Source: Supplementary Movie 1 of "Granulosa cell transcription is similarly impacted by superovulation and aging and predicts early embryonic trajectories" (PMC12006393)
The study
The authors collect ovulated cumulus-oocyte complexes (one oocyte surrounded by somatic granulosa cells) from young and old female C57BL/6 mice, after natural ovulation or hormonal superovulation, and compare RNA from each oocyte and its own granulosa cells.

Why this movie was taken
It is an example of the manual bench procedure, not a comparison of conditions. The methods describe dissected oviducts, whose ampullas are torn under a stereomicroscope, drops of M2 medium under mineral oil, the enzymes hyaluronidase and Accutase, and fine glass and mouth pipettes. Media are changed between manipulations so that samples do not mix. No fluorescent marker is described for this procedure; the contrast is from ordinary stereomicroscope light. The age and ovulation treatment of the mouse filmed are not stated. Magnification, scale and playback speed are not given; the file has many repeated frames, and views may change between steps.

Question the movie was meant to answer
What do the tissue, complexes and cells look like during this handling, and how do they respond to each manipulation?

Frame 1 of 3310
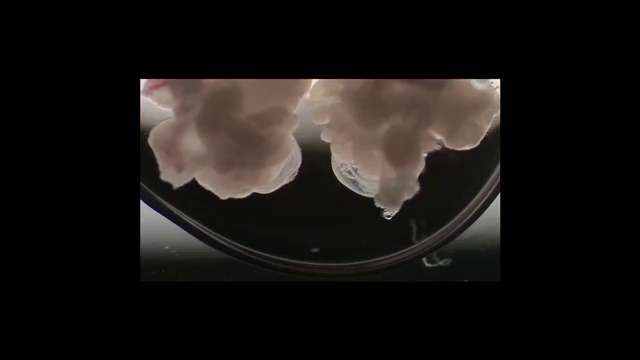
The tissue here still holds the ovulated eggs, if they are present, inside the mouse reproductive tract. After the LH surge, cumulus granulosa cells around each oocyte secrete hyaluronan, which swells into a sticky matrix, while the oocyte resumes meiosis and normally arrests again at metaphase II. Cilia on the oviduct's fimbriae catch this complex and propel it to the ampulla, the wide segment where fertilization occurs; peristalsis helps mainly by keeping the complex in contact with the cilia (PMC13128679). Before ovulation, granulosa cells feed the oocyte and control its meiosis through gap junctions on processes that cross the zona pellucida. That partnership is why the authors want RNA from each oocyte and its own companions. The coming steps should test what holds the complex together: the ampullary wall, the hyaluronan matrix (hyaluronidase) and cell attachments (Accutase).

At this point two dissected masses lie in a dish, probably the two sides' oviducts with attached ovary, fat or connective tissue. Their opaque, folded, pinkish lobes fit thick, vascular tissue, and the thin translucent margins could be membrane, fat or distended wall; I cannot securely identify an ampulla. No cumulus cloud or oocyte is recognizable outside the tissue, and the small pale speck in the medium is too indistinct to call one. Nothing yet shows whether this female ovulated.

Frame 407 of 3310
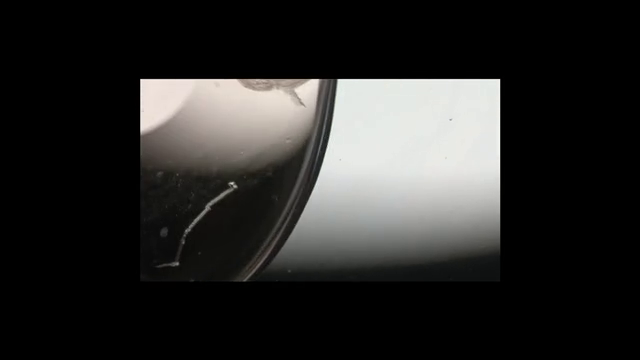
The thin-walled pouch at the tissue margin is caught on an instrument tip, stretched and then torn. The wall first comes into view as a rounded, translucent sheet creased by herringbone-like folds that gather toward the tip, as expected of a pliant membrane pulled at one point. It is drawn down to the dish floor into a narrow, taut cone. When the tip slides free, the wall snaps back toward the tissue, shortened, with a pointed tag where the pull had been. The recoil shows that the wall was under elastic tension, and the tag is most likely its torn edge.

This makes solid fat unlikely for that margin. A distended ampulla fits best, since its wall thins after ovulation as fluid and cumulus complexes fill it and its mucosa is normally folded; the ovarian bursa or mesosalpinx would also look thin and creased. The jointed line left on the dish grows along the path of the tip, so it is most likely a scratch and not tissue. No cumulus cloud has come through the tear yet, so ovulation remains unshown.

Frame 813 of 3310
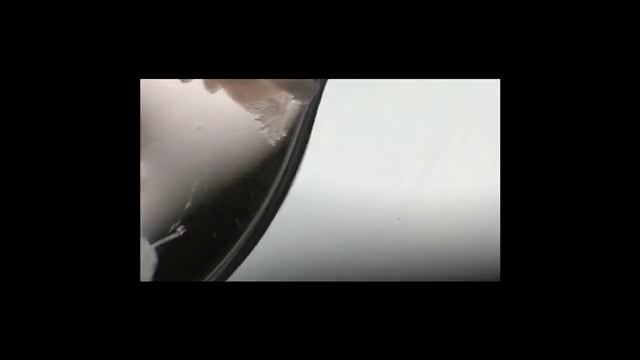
The torn ampulla gives up its contents as one cohesive mass, the first good evidence here that this female ovulated. A small, translucent bulge appears beside the torn tag and enlarges with no tool in view. The distended wall is probably recoiling and squeezing out the soft gel, perhaps helped by smooth muscle contraction. Forceps then press along the tissue, and the bulge becomes a larger, grainy, lobed cloud that stays attached and rounds up rather than scattering.

This behavior fits expanded cumulus: granulosa cells spread through hyaluronan cross-linked by the joint action of TSG-6, inter-alpha-inhibitor heavy chains and pentraxin-3, which makes it viscoelastic (PMC4661386). The lobes may be several complexes stuck together, but no oocyte is securely resolved.

The forceps next draw the ampulla out into a long, thin strip with the cloud at its end and touch it down. The cloud stays on the dish floor as the wall is let go and springs back, frayed and slack. The mass therefore adheres better to the dish than to the emptied mucosa and parts from it whole. The folded pouch is therefore most likely the ampulla.

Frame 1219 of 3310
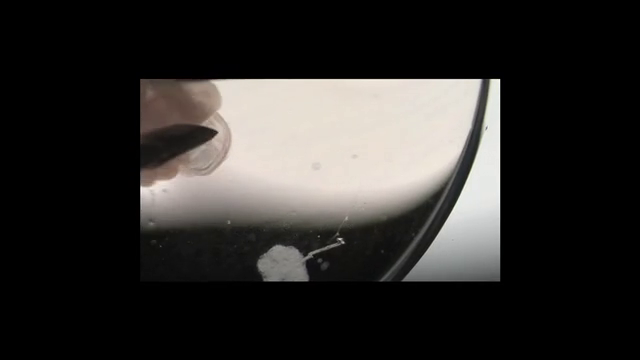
The first oviduct's contents now lie free on the dish floor as one pale, scalloped clump. The clump holds its outline and its place over the scratch mark while tissue and tools move nearby. Diffusion and gentle flow are evidently not enough to disperse it, as expected if cross-linked hyaluronan still binds the granulosa cells. Its lobes could be neighbouring cumulus complexes fused through their matrices, though no oocyte can be made out.

A second tissue mass, probably the other oviduct, has been brought in. Two pairs of forceps grip and part its bulky tissue, which brings a rounded, translucent pouch clear. This is most likely an unopened, fluid-distended ampulla; the curved bands inside suit mucosal folds seen through a stretched wall. The pouch still bulges smoothly with an instrument tip over it, and no cloud has escaped, so its wall appears to remain a barrier. The faint round bodies nearby could be bubbles, droplets or debris; I cannot call them oocytes.

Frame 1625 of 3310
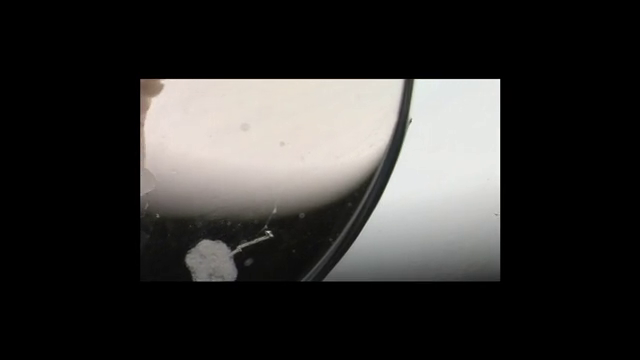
The second ampulla is torn open and begins to extrude its contents, repeating what the first did. The instrument tip hooks the taut pouch and stretches it downward; when it is released, the wall springs back slack and creased with a pointed, torn tag. A small translucent bead then emerges beside the tag and swells into a smooth, rounded lobe, at first with no tool touching the tissue. Wall recoil, perhaps with smooth muscle contraction, probably starts the gel through the narrow tear. Forceps then return and hold the tissue, not the lobe, and the lobe grows further and becomes knobbed, so squeezing probably expels the rest. It stays whole, which again suits cumulus cells held in cross-linked hyaluronan. By the end the tissue is being drawn down toward the dish floor with the lobe still riding at its tip, so it has not clearly detached.

The first clump keeps its scalloped outline throughout, shifting only together with the dish. Its matrix therefore shows no visible loosening in the medium. Faint spots within it could be oocytes, but they are too indistinct to identify.

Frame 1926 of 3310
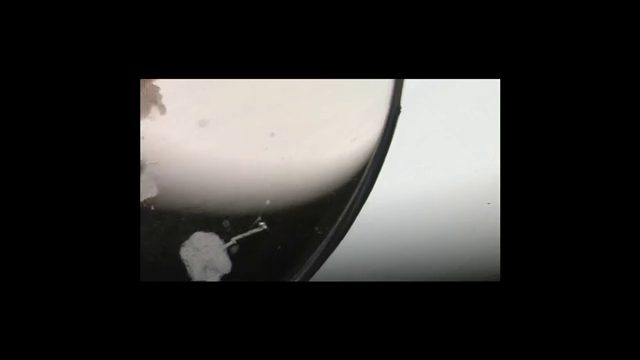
The second ampulla's contents cling to the torn wall through repeated attempts to deposit them. One lobe, recognizable by its knobbed outline, hangs from the tissue by a thin neck; the forceps draw it down toward the dish floor several times, the wall stretching into a long strip, and several times the lobe comes back up still attached. It neither breaks up nor visibly loses volume, so this is one mass swung on its tether and not a series of portions. The neck suggests a viscoelastic gel that stretches between granulosa cells outside and material or wall behind it, as expected of a hyaluronan matrix.

By the end, the tissue has sprung back with a ragged edge, the forceps are withdrawn, and a pale lobe lies well below it with no bridge. The mass has therefore probably been wiped off onto the floor, as the first was, although the moment of parting falls at the edge of view.

The first clump keeps its scalloped outline, with no visible shedding of cells, so nothing yet indicates enzymatic loosening. Oocytes remain unresolved.

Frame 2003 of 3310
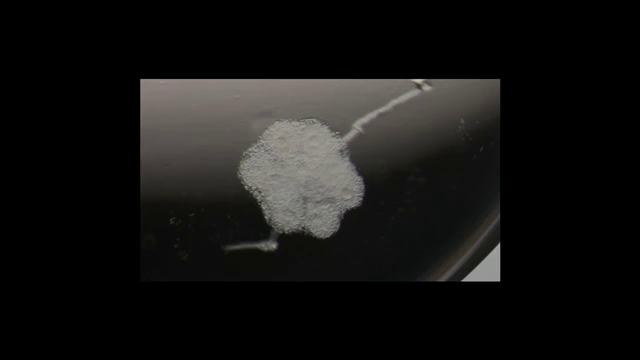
Both ampullas have now given up a cohesive cumulus mass. The second mass lies alone in the medium with no neck to the tissue, and stays compact after the tissue is lifted away. The fine dotted lines near it follow the paths of the forceps and are probably scratches, with perhaps some torn tissue or loose cells. It is smaller than the first clump, perhaps because it holds fewer complexes or some stayed behind in the oviduct.

At higher magnification, the first clump proves to be a crowd of cells: fine, bead-like grains, most likely individual granulosa cells, stud its surface and roughen its edge. Several larger, faint round bodies lie among them, some near the centres of lobes. These are probably oocytes, but no zona or polar body is resolved, so neither their number nor their meiotic stage can be read. Shallow clefts between lobes support several complexes fused through their hyaluronan matrices. No halo of shed cells surrounds the clump, so the matrix still appears intact.

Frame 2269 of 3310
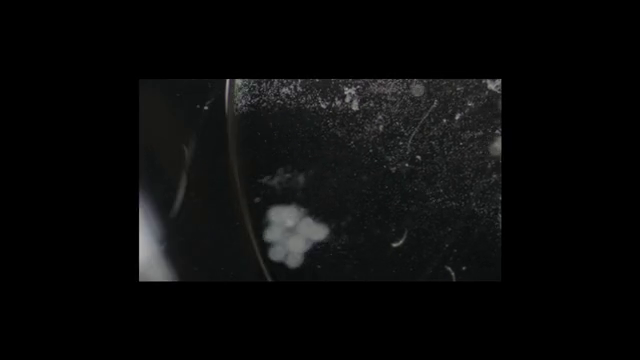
The cumulus mass shows its modular make-up and then holds together under a strong pull. The first clump stays unchanged at high magnification, with no cells leaving its edge. After a change of view, a clump appears as roughly eight rounded units, some with a paler core. Each unit is probably one complex: an oocyte hidden within granulosa cells, joined to its neighbours by fused hyaluronan matrix. Whether this is the same clump, or whether enzyme has been added, isn't shown.

A pipette settles over one small marginal unit, which is then no longer seen separately, and pulls. The whole clump stretches toward the tip, and as the pipette leaves the drop a thin, pale strand spans from its tip to the clump. The strand must be material drawn out of the clump, most likely hyaluronan gel. It then parts, leaving the clump near the drop edge, turned and rearranged but in one piece. The pipette has probably taken the gripped complex, but the rearrangement makes unit counts unreliable. A faint wisp beside the clump may be outer granulosa cells and matrix sheared off. The many specks around the drop were there before the contact, so they don't demonstrate dispersal.

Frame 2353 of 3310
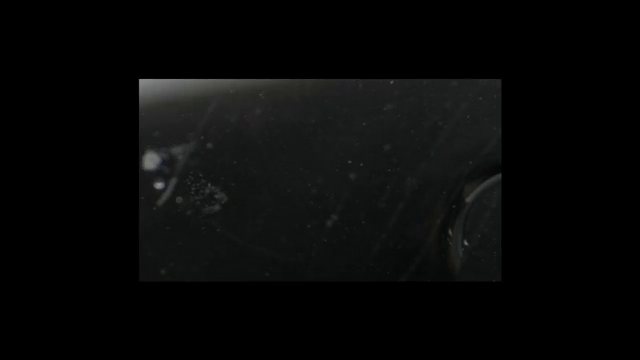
A complex drawn from the clump is probably set down alone in another drop, shedding some of its granulosa cells on the way. The pipette is lifted straight from the clump and held while the dish slides beneath it to another drop, where it is lowered and presses out a pale, ragged mass. Once it withdraws, a compact pale body remains with translucent wisps and a patch of separate, bead-like grains. The body is about as wide as one unit of the clump, which fits a single complex still bound by hyaluronan. The wisps could be torn matrix, and the grains are probably granulosa cells from its outer layers.

The patch is there as soon as the tip clears, then hardly spreads. That fits abrupt shear during pipetting, with cells settling on the dish, better than steady digestion in place. Earlier hyaluronidase exposure could have weakened the matrix, but enzyme addition isn't shown. The small bright sphere is probably a bubble. A faint round body nearby might be a stripped oocyte, but I can resolve no zona.

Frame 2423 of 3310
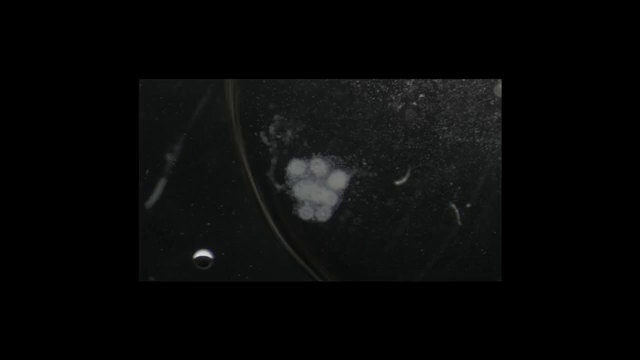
The loose patch of grains stays almost unchanged, keeping its spacing and outline apart from one small shift of the whole scene. Its cells, if they are cells, have probably settled or remain caught in residual matrix, which again favours a brief mechanical disturbance over continuing digestion.

The view then cuts to a multi-complex clump near a drop edge, probably the eight-unit one because a wisp again lies beside it. Its units remain packed together, several with a distinct core, as expected if dense granulosa cells surround an oocyte; the central units are still fused. The margin now looks fuzzy, with fine grains just outside the upper units and a stringy strand trailing from one side. This suggests that peripheral granulosa cells and matrix are loosening before the inner layers, a pattern hyaluronidase would produce as it works inward. Pipetting shear could do the same, and the cut hides whether enzyme is present or how long this took. No bare oocyte is identifiable.

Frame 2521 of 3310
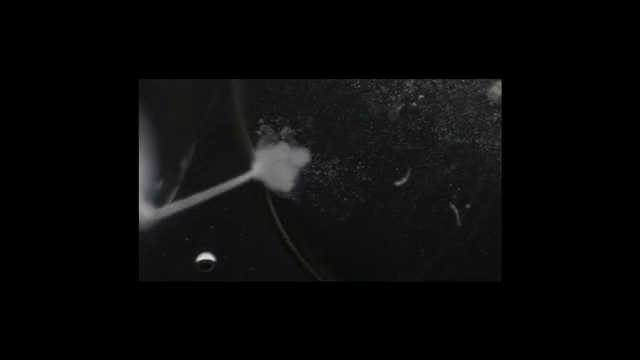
The complexes are pulled until their shared matrix draws out into a strand, while their outermost cells let go. A glass pipette first settles over one upper marginal unit. It then pulls, and the whole clump follows toward the drop edge, its near side drawn into a cone. As the pipette rises out of the drop, a pale, straight strand joins the cone to the pipette's lifted, out-of-focus end. The strand lies at a different angle from the pipette and lacks its two bright glass walls. It is therefore most likely stretched hyaluronan gel, perhaps sheathed in medium, which makes this matrix strongly viscoelastic.

Separate grains now lie in and beside the area the clump has left, where some fringed its margin before. These are probably peripheral granulosa cells, so this supports the earlier idea that the outer layers loosen first. The inner matrix still carries force between units, arguing against complete hyaluronidase digestion. The gripped unit is no longer distinguishable and may have entered the pipette; the others have blurred together, probably through compression or movement out of focus. No bare oocyte is visible.

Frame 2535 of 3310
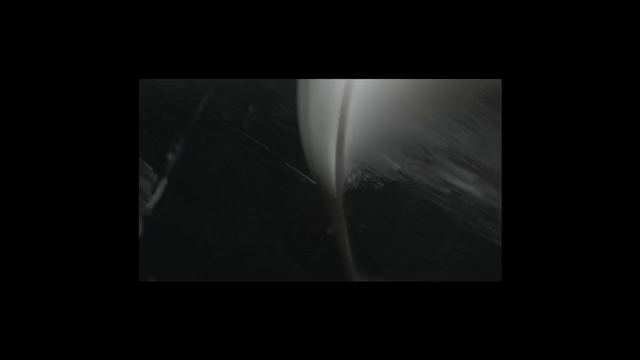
The stretched matrix gives way at the strand, and the remaining complexes spring back as one body. The strand and the cone at the drop edge disappear together, and the clump moves a short way back inside the drop and broadens into a lobed mass, covering part of the grain patch it had uncovered. Matrix and cell contacts therefore still join the units; one upper unit keeps a distinct round outline but remains attached. Elastic recoil of hyaluronan gel explains this well, since the pull ended when the strand broke.

The clump now covers slightly less area than before the pull, by roughly the area of one unit, which fits loss of one complex to the pipette; compaction and defocus could also contribute. The side that was pulled is now ragged, with translucent material and small rounded bodies nearby. These are probably cell clusters or torn matrix, although bubbles or stripped oocytes cannot be excluded.

The streaked motion that follows is the dish sliding away, not a change in the clump. Nothing here requires enzymatic digestion.

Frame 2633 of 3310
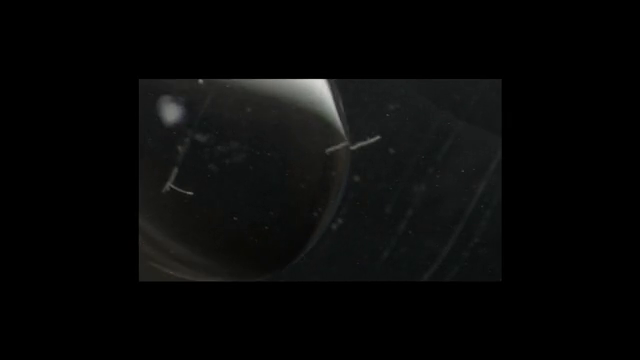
A second piece of cumulus is carried to its own drop and again separates into a compact body and loose matrix with cells. As the dish slides under the raised pipette, the first delivered body passes through view with its bubble and grains. It is the same size as when it was set down and its patch has not dispersed, so its granulosa cells are still bound and digestion there isn't visible.

The pipette then enters the neighbouring drop. A faint, translucent patch appears beside its tip, becomes a little more granular, and stays after the pipette leaves, next to a bright, dense body. The body is about as wide as one clump unit, allowing for blur, so it is probably a second single complex; no zona or oocyte is resolved. The patch is probably matrix fragments with shed granulosa cells. It arises abruptly during expulsion and then barely spreads, so pipetting shear or release of already loosened cells explains it better than digestion in this drop. The drop may be a wash of fresh medium or contain enzyme; the frames don't show which.

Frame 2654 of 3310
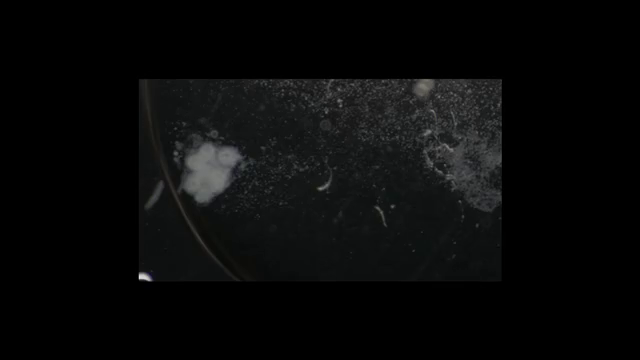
The remaining complexes stay fused while a wide field of separate cells lies around them. The dish is moved and the view returns to the lobed clump beside its drop edge: an upper unit still has a distinct outline and core, and small rounded bodies flank its ragged side. It keeps the slightly reduced area it had just after the last pull, so no further units have visibly been lost and matrix or cell contacts still bind the rest.

Fine grains trail from its other side, and farther off lies a dense granular sheet edged with strands. The loose grains are probably granulosa cells shed from outer layers, and the sheet may be cells held in collapsed matrix or mucus. Such abundant loose cells could reflect hyaluronidase, but repeated pipetting or release of pooled cells would also produce them. Nothing spreads once this view appears, so active digestion isn't shown. Faint ring-shaped bodies could be stripped oocytes or bubbles; no zona is resolved.

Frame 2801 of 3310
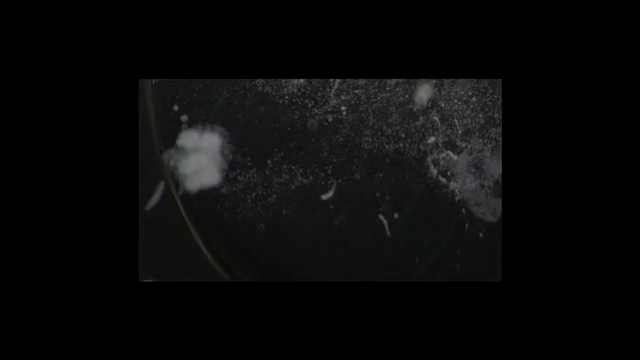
The complexes are pulled a third time, and again their cores stay bound while matrix is drawn into a strand. A glass pipette settles against an upper unit, and the cleft between the upper and lower units becomes clearer, probably because they pivot on softer matrix. The whole clump is then dragged to the drop edge, its near side tapering into a bright strand that runs toward the departing pipette. Once the strand is gone, the clump lies back inside the drop, rounder and still lobed. The repeat of stretch, strand and recoil shows that the matrix remains viscoelastic after two earlier pulls. Whether a unit left with the pipette can't be told here, because the clump's area is unchanged and its edges have frayed.

The clump now has translucent, frayed lobes on both flanks, probably peripheral granulosa cells and matrix teased loose by shear, though defocus may exaggerate them. The nearby grains hardly follow the pull, which supports cells already detached and settled. Some small flanking bodies are no longer visible; they may have been aspirated, displaced or covered. The abrupt change fits mechanical loosening; enzyme could be weakening the matrix, but neither its addition nor a bare oocyte is shown.

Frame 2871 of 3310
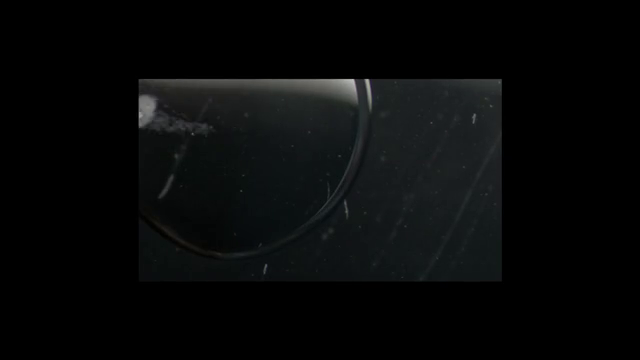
A third piece of cumulus is delivered to a fresh drop, again as a dense body and a loose trail of matrix and cells. The dish slides under the raised pipette to another drop whose floor is nearly clean, without the carpet of grains around the clump. The pipette is lowered with a pale, rounded body beside its tip, larger than the tip's opening, which is most likely a complex carried from the clump. Next, the pipette is gone and the dense pale body lies at the edge of view, with a granular, translucent streak extending from it.

The streak is new while the drop stays still, and nearby specks keep their places. This suggests that flow laid down granulosa cells and hyaluronan fragments already loosened earlier, rather than digestion starting here. Transfer to cleaner medium leaves most free cells behind, so cells that remain with this complex are more likely its own, though the drop could contain enzyme. No bare oocyte is resolved.

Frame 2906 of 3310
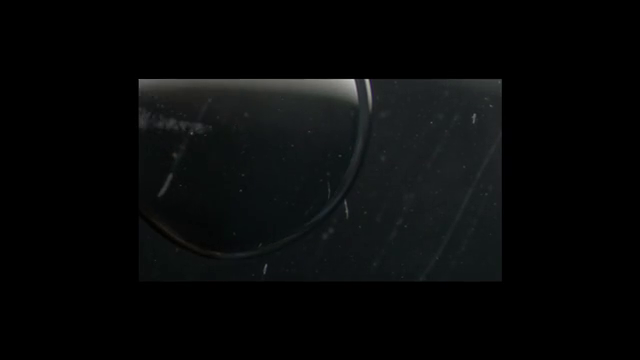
The granulosa-cell and matrix streak stays together as one strip in the new drop, so its cells are probably still held in residual hyaluronan or mucus rather than fully freed. The dense body at its end passes out of the field early on while the streak stays behind. It was probably the compact complex moved just out of view, since it was a rounded body seen after the pipette had cleared.

The streak then becomes coarser and broader near the edge of view and reaches slightly further into the drop. Later it blurs and slips back to about where it began, while specks and marks elsewhere keep their places. This small out-and-back movement suggests local flow, perhaps from a pipette out of view, pushing and drawing a flexible strand. The final blur probably reflects motion or loss of focus, not cells dissolving. No grains spread steadily from the streak, so digestion in this drop remains unshown, and no oocyte is resolved.

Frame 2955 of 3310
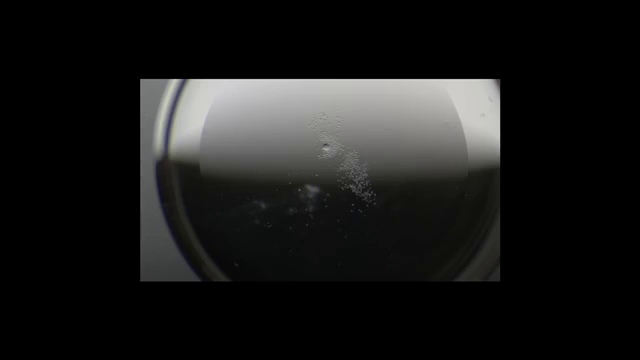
The granulosa cells now appear as a true single-cell suspension, the clearest loss of cell-to-cell attachment so far. Until the cut, the streak regains its grainy texture and otherwise stays a coherent strip, and a pale body, probably the complex, shows briefly at its outer end. Digestion there still isn't shown. The new view reveals a drop holding well over a hundred separate, similar-sized beads in a broken trail, and among them one larger round body with a sharp dark-and-bright rim. The body is at least four times as wide as a bead, a minimum because the beads are at the limit of resolution. One large cell among many small ones is what a single digested complex should give: an oocyte and its granulosa cells.

The body and beads are shaded the same way round, so both refract light like cells denser than medium. An air bubble should be shaded the opposite way, although an oil droplet isn't excluded. Separation of the beads implies that both the hyaluronan matrix and cell contacts have given way, as hyaluronidase and Accutase would achieve together, with pipetting helping. That step falls outside the footage. Pale, blurred clumps nearby may be undigested cumulus or matrix.

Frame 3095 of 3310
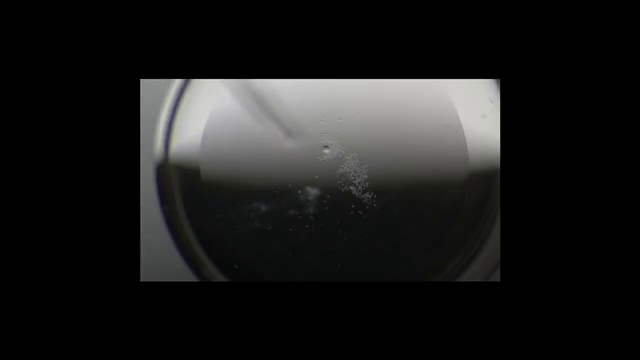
The separated cells stay put without further spreading, so dispersal was already complete when this view began and no digestion is in progress here. Bead spacing along the trail barely changes until a pipette arrives near the end, and the pale clumps neither shrink nor shed cells. The beads have probably settled on the floor of the drop, where the large body, the probable oocyte, rests among them. As the pipette dips in, the light in the drop changes and the whole scene slips slightly, so the cells nearest the tip look fainter while the denser trail farther away keeps its pattern. I see none move toward the tip, so this is better read as lighting than as loss of cells.

The pipette's position suggests that it is being brought to pick out the large body. That body remains unchanged beside the small cells, and no zona or polar body is resolved to confirm it as an oocyte or show its meiotic stage.

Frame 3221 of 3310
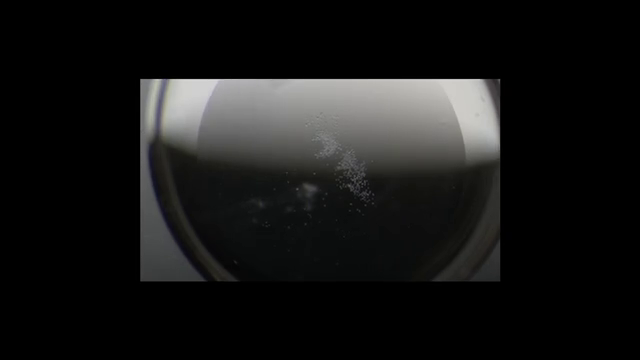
The oocyte is most likely being parted from its own granulosa cells here. The large, sharp-rimmed body stays put while a glass pipette is positioned nearby, then moves toward the tip in small steps, out of the cell group and over about one and a half of its own widths. It blurs close to the opening and is gone a moment later, with the tip still in view and the spot empty; then the pipette is withdrawn. Aspiration is the natural reading, although its passage up the glass can't be seen.

The small cells barely follow. If the body is the oocyte, the hyaluronan matrix and the cumulus processes that crossed its zona no longer tether it to them. Cells settled on the floor would also feel less of the suction than one large, protruding body.

This selective removal fits a single digested complex, in which one oocyte and its matched granulosa cells can be collected separately. No zona is resolved, so the identity still rests on size, shading and context.

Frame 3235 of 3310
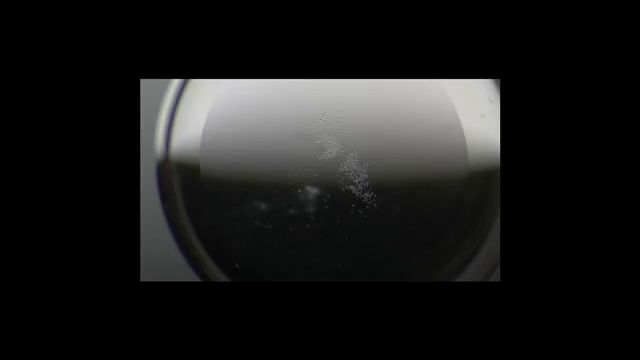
The granulosa cells do not visibly respond in this interval: they stay where they were left, as a settled, single-cell population without the large body. The whole drop shifts slightly and the cell trail shifts with it, keeping its narrow waist, its spacing and its few outlying cells. The cells therefore probably rest on the floor of the drop or stick to it weakly, since freely suspended cells would be expected to lag or swirl. The pale clumps beside them also keep their shape and shed nothing, so any undigested cumulus or matrix there is not visibly loosening.

The upper cells fade briefly and then reappear in the same pattern as the light boundary sweeps over them, which supports reading their earlier thinning as optical. The sharp-rimmed body, the probable oocyte, does not return, consistent with its removal, but nothing new settles its identity.

